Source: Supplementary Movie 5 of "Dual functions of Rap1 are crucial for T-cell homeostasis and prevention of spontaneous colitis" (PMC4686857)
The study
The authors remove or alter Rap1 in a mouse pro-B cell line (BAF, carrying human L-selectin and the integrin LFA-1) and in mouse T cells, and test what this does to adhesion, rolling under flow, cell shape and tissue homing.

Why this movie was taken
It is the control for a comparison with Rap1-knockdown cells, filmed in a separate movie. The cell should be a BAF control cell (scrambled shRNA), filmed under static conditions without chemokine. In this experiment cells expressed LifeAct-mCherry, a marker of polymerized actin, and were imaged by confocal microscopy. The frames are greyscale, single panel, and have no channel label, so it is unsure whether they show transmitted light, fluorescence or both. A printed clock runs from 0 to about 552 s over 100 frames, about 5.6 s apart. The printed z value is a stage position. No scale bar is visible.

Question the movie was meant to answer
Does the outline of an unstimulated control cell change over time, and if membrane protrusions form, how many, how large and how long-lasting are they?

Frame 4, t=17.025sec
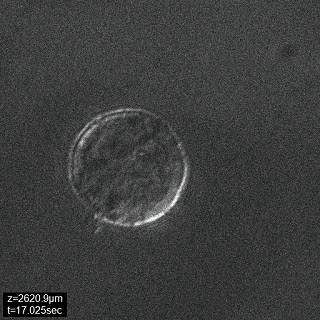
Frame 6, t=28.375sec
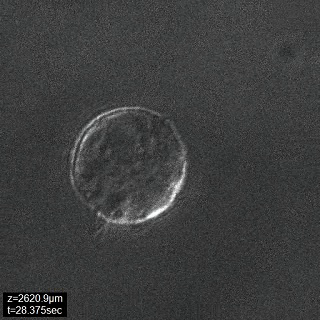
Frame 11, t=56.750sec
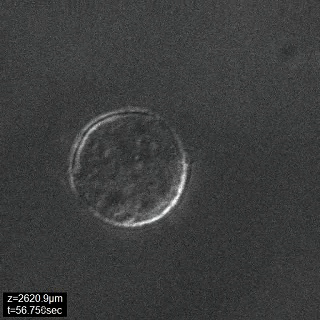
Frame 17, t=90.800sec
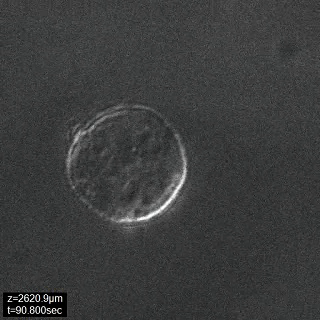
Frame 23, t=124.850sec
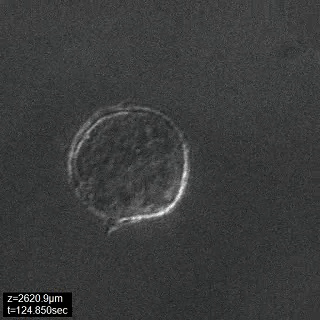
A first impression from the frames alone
Long processes favour one pole over an optically similar opposite pole, suggesting a hidden axis in a round cell. Seen: the clear long processes (frames 3-8, 19-28, about 37-44 and 89-94) come from one sector of the outline, between the start of the brightest rim and the lower end of the double arc. The opposite shoulder shows only a tiny process near frame 20 and slight roughness near frame 26. The notes worried that relief contrast favours some directions. Inference: relief contrast should show a thin radial process about equally well at two opposite poles, because both lie at the same angle to the shading axis. The opposite shoulder therefore acts as a partial internal control, and its near silence suggests a real bias. The cell may hold a weak protrusive polarity without chemokine, too weak to form a front or uropod. Tilt of the cell, focus and the small event count are the main cautions.

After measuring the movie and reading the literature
Long cell processes cluster on one side
In one resting control cell filmed for nine minutes, 4 of 4 long surface processes grew from the lower-left part of the outline and 0 of 4 from the equally visible opposite side, but four episodes in one cell are too few to show a hidden axis, and the sites of all strong events together do not differ from random.

The claim of a hidden axis cannot be settled: it needs many control cells, 3D imaging and a landmark fixed to the cell, and none is available here. What stands is a count in one cell. Of 4 long process episodes, 4 arose at lower left (frames 4-7, 21-33, 38-44 and 88-93, at about 244, 256, 208 and 205 degrees) and none at the opposite shoulder, which gave one short process and a few stubs. Strong frames number 28 against 2.

The reader's optical argument was tested and holds. The bright pole lies near 300-308 degrees, so both sectors sit at similar angles to the shading. Real process images turned by 180 degrees and pasted at upper right scored 7.8-13.3 against about 2 without the paste. In-focus processes of that contrast would have been seen there, so the gap is not relief contrast.

Several measurements go against an axis. Four falling on one of two equal poles has a probability of 0.125, and the sites form two close pairs. Swapping the poles at random by time block gives 0.06-0.25 for 20-25-frame blocks; 10-frame blocks give 0.004-0.047 but cut episodes apart. All 16 strong events around the outline show no significant direction (p=0.33; 0.12 for the 11 outside the rim halo). The upper left is also active, with a folded bleb at frames 15-23 and a spike at 28-31. The cell is better described as having a quiet upper right than one active pole.

Cause is untested. The interior texture decorrelates within 8-16 frames, so the sector cannot be tied to the cell across about 90 frames. One focal plane leaves tilt, dish contact and processes out of plane open; the outline is tented around one process. No movie opened shows a second control BAF cell; the others have no common lower-left bias by eye, and automated counts there failed.

In the source paper Fig. 1f plots bleb number and duration without angles. Supplementary Fig. 4a, opened at checking, plots roughly a fifth to a quarter of unstimulated control cells with polarised phospho-ERM, so basal polarity in some controls is already reported. Ba/F3 cells are known to polarise in IL-3 and round up on handling. A weak axis would be a modest case of known behaviour. I hold chance and local repetition at about 60%, real weak polarity 25%, a laboratory-frame cause 15%.

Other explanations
1. Real weak or residual cell polarity, about 25%. FOR: Supplementary Fig. 4a plots roughly 20-25% (read by eye; n=40 per group) of unstimulated control cells with polarised phospho-ERM; Ba/F3 cells in IL-3 are normally 80-90% elongated, round up on handling and recover in 1-2 h (PMC6394298); the quiet upper right is a real gap. AGAINST: no marker or front in this film; the upper left is active too; event directions overall are not significant. Interior rotation is recovered for injected 3-12 deg turns, but texture correlation falls to 0.23 by 8 frames and 0.14 by 16, so the sector cannot be followed with the cell.
2. Lab-frame cause: tilt, contact or anchorage to the dish, slow flow, about 15%. FOR: the outline is tented around a process at frames 22-24; processes bend at 41-43 and 91-93. AGAINST: no common lower-left bias in other movies by eye. One focal plane cannot exclude processes out of plane at upper right.
3. Relief contrast favouring one of the two poles: under 3%, rejected by checks. It does weaken counts at upper left and lower right.

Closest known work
Nearest opened: PMC6394298 (opened, passages): Ba/F3 cells polarise in IL-3, round up on handling and recover. Same cell type, polarity without chemokine. Left as new: only the position of processes on one round cell.
PMC2808253 (opened, passages): in nocodazole-treated T cells successive blebs extend in the same membrane region; phospho-ERM not polarised in most resting controls. Same: local repetition; differs: drug-treated, T cells on ICAM-1.
PMC12457651 (opened, passages): the centrosome sets the T-cell polarisation axis after CXCL12. Same: pre-set internal axis; differs: chemokine needed.
PMC5532237 (search opening only): cell shape predicts bleb sites in Dictyostelium.
PMC4328143 (search opening only): contractility triggers polarised stable-bleb cells; much stronger polarity.
Source paper PMC4686857 (opened, passages and figures): Supplementary Fig. 4a, basal phospho-ERM polarity in a minority of controls.

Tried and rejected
A first circle fit was about 9 px too large and hid rim events; redone. A raw ring score was dominated by the bright rim; a temporal median was removed. Thresholds of 2-3 mostly count noise and halo, so 5-7 were used. Automated sector counts in other movies failed on centring. Cell-frame registration failed beyond about 8 frames. Relief-contrast origin rejected by implants. Overall directionality of strong events was tested and not significant, p=0.33, or 0.12 outside the halo. Block-swap significance depends on block length (0.004 to 0.25).

